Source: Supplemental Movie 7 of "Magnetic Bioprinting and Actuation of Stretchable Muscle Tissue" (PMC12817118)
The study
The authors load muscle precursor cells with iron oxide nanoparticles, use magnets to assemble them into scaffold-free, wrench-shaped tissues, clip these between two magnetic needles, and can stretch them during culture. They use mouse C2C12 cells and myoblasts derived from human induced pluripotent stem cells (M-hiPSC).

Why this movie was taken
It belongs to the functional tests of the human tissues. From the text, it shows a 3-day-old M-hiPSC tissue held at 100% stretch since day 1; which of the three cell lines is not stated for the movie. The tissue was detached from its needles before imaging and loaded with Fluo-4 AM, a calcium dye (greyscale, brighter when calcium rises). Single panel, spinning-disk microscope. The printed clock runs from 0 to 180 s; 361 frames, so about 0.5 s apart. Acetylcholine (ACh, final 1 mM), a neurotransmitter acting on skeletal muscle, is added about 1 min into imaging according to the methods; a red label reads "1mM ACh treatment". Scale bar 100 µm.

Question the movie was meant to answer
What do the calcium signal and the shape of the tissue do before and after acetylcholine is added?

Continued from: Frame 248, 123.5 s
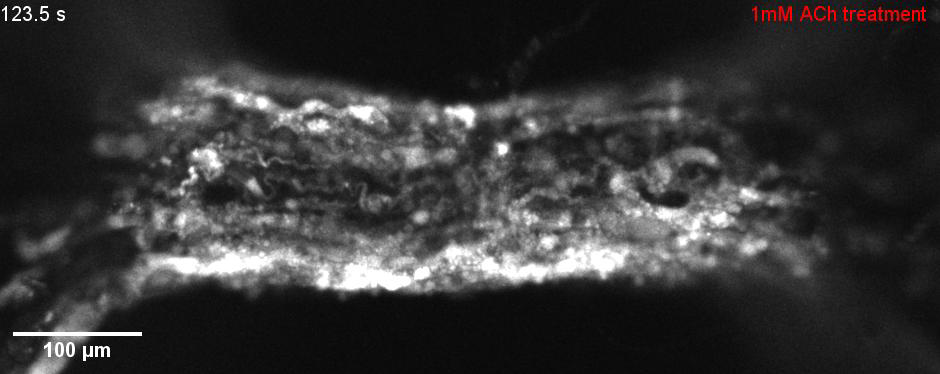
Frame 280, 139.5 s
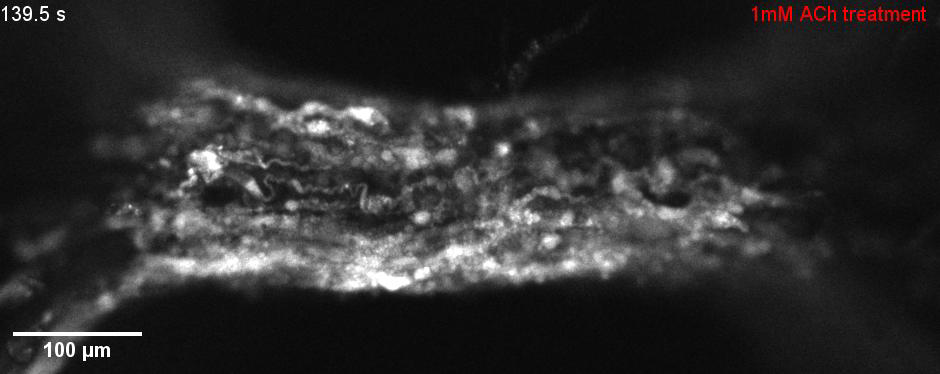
Marginal fluorescence keeps falling, now nearly 80 s after acetylcholine, and the tissue continues its slow relaxation. The brighter margin loses nearly all its saturation, leaving one small intense patch near the waist, and the strand beyond the flared end dims with it. Pumping into stores or out of the cells, with desensitised receptors, could account for this recovery. Focal drift still inflates the loss, because the interior threads sharpen as the outer cells soften, and bleaching may add to it.

Against this decline, a cell beside the brighter margin almost doubles its signal between 131 and 139.5 s. It also peaked near 117 s, so it is probably firing repeated slow calcium transients. The curved cell near the oval void peaks at about 124 s and falls back by 139.5 s; a calcium transient and a passage through the focal plane both remain possible there.

Cells along the strip draw apart by a further 0.7%, bringing the lengthening since 96 s to about 1.7%, with matching narrowing. Falling calcium is therefore accompanied by partial re-lengthening, as expected if myosin tension declines and compressed tissue recoils. Most of the contraction persists, held passively or by weak remaining force.

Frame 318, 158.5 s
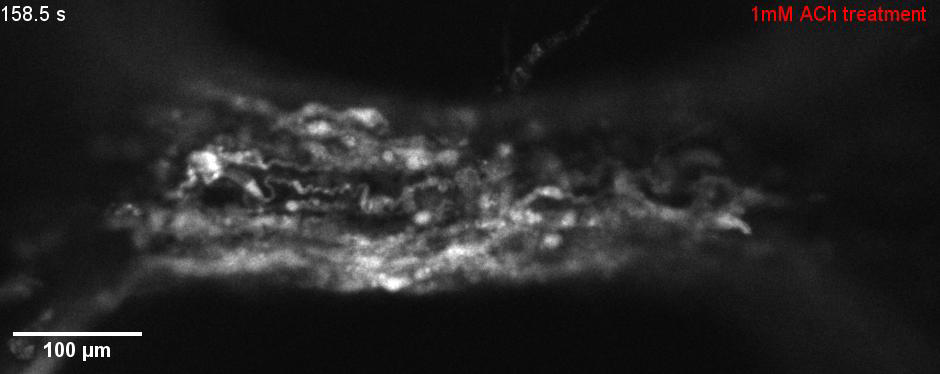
The tissue keeps lengthening slowly about 95 s after acetylcholine, while any further fall in marginal calcium is hard to separate from focal drift. The brighter margin dims steadily, most strongly in the half toward the oval void, but there its granular cells also blur into a haze and the void's rim softens. Over the same period an arched elongated cell nearer the waist and a slender cell at that end sharpen and brighten. Because they come into focus together and gradually, these gains are probably not late calcium responses. Near the waist, the last intense patch shrinks while the texture around it stays fairly distinct, so some calcium removal or bleaching probably continues there.

Single cells are still active. The cell beside the brighter margin that peaked near 140 s has returned to a low level by 155 s, and one dim cell near the flared end on the same side of the waist lights up from 155 s to 158.5 s.

Cells along the strip move apart by another 0.6%, again with narrowing, so recovery reaches over 2% since 96 s. The wavy threads keep most of their bends, and much the greater part of the shortening remains.

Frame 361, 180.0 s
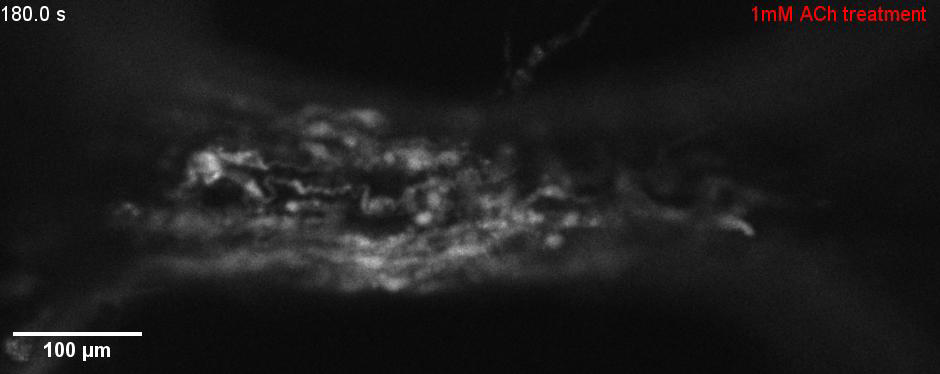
Nearly two minutes after acetylcholine, fluorescence falls in almost all cells, yet a few single cells fire calcium signals and the tissue is still slowly relaxing. The brighter margin loses its last intense patch near the waist, and the interior threads and the cell beside the dark void near one end fade while staying fairly sharp. Bleaching probably contributes alongside calcium removal; Fluo-4 brightness alone cannot separate them.

One rounded interior cell near the waist nearly doubles its signal by 164 s and settles by about 172 s. The cell beside the brighter margin rises again, peaking near 168 s. Another rounded cell near the waist, indistinct at 176.5 s, more than doubles by 180 s. Such steep rises while neighbours dim are unlikely to come from focus, so isolated activity like that before acetylcholine has returned.

The strip lengthens by about another half percent. Since 96 s it has regained some 2.7% of its shortened length and narrowed by as much, roughly one sixth of the contraction. Fading tension and elastic recoil would explain this, whereas weak myosin force or passive retention could hold the rest. Acetylcholine was thus followed by a calcium rise, a sustained contraction and the start of relaxation.

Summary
Human muscle precursor cells form this free strip, and acetylcholine probably depolarises them through nicotinic receptors, raising calcium so that myosin pulls on actin. Before the drug, scattered single cells raised calcium out of step, some over tens of seconds and a few within 2–3 s, with no twitch; the strip crept about 1% shorter. The label appears at 59.5 s. Marginal cells began to brighten at about 62–63 s and glowed along almost their whole length by 63.5 s. Shortening was clear by 64.5 s and ran at 3–4% per second, slowed to under 1% per second by 71 s and neared a plateau by 73.5 s. In total the strip shortened by about 15%, measured both on one margin and between interior landmarks. One end travelled much farther than the other, and the strip widened.

When focus returned to the interior at 73.5 s, the same structures had several times their earlier contrast, so the interior probably responded too. It faded over the next 10–20 s and the margins more slowly, faster than bleaching before the drug. From about 96 s the strip lengthened by 2.7% and narrowed by a similar fraction to 180 s, a partial relaxation. Focus shifts near 60, 71.5, 73.5 and 96 s limit what single brightness changes mean.

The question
The movie answers this partly. Before acetylcholine, calcium activity is sparse and the shape nearly steady. After addition, marginal calcium rises first (62–63.5 s), then the tissue shortens (mainly 63.5–73.5 s), holds to about 96 s and relaxes by roughly one sixth by 180 s. The sequence and the convergence of both ends on the waist are clear. Mechanism is not: there is no vehicle addition or receptor blocker here, so fluid disturbance and muscarinic signalling remain possible, although tubocurarine reduces such responses in other engineered human muscle (PMC4337710). The size and duration of the calcium rise are uncertain, because the margins saturate and focus moves. When the interior rose, and the force during the hold, cannot be determined.

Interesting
1. Most of the shortening persists while fluorescence falls, and only about one sixth is recovered. The slow lengthening is coherent along the strip, and the focal step at 96 s did not mimic it, so I am fairly confident it is real. Whether passive retention or weak myosin tension holds the rest is open. Washout or blebbistatin during the hold, force recording on needles and a ratiometric dye would separate them.

2. The interior threads are already wavy at 0 s, and their stretch shortened with the tissue by about 14%. They may be slender cells or matrix left slack when the stretched tissue was detached. Confidence is high for the timing, low for identity. Imaging through detachment with membrane and collagen labels would test this.

3. Single cells fire again with acetylcholine still present: one near 104 s, one repeatedly near 117, 140 and 168 s, and others near 164 s and from 176.5 s. Because the tissue-wide signal is then declining, these cells may be unfused myoblasts signalling through stores rather than desensitising nicotinic receptors; that is a guess. Longer imaging with receptor and IP3-pathway blockers, then staining the same cells for myosin heavy chain, would test it.

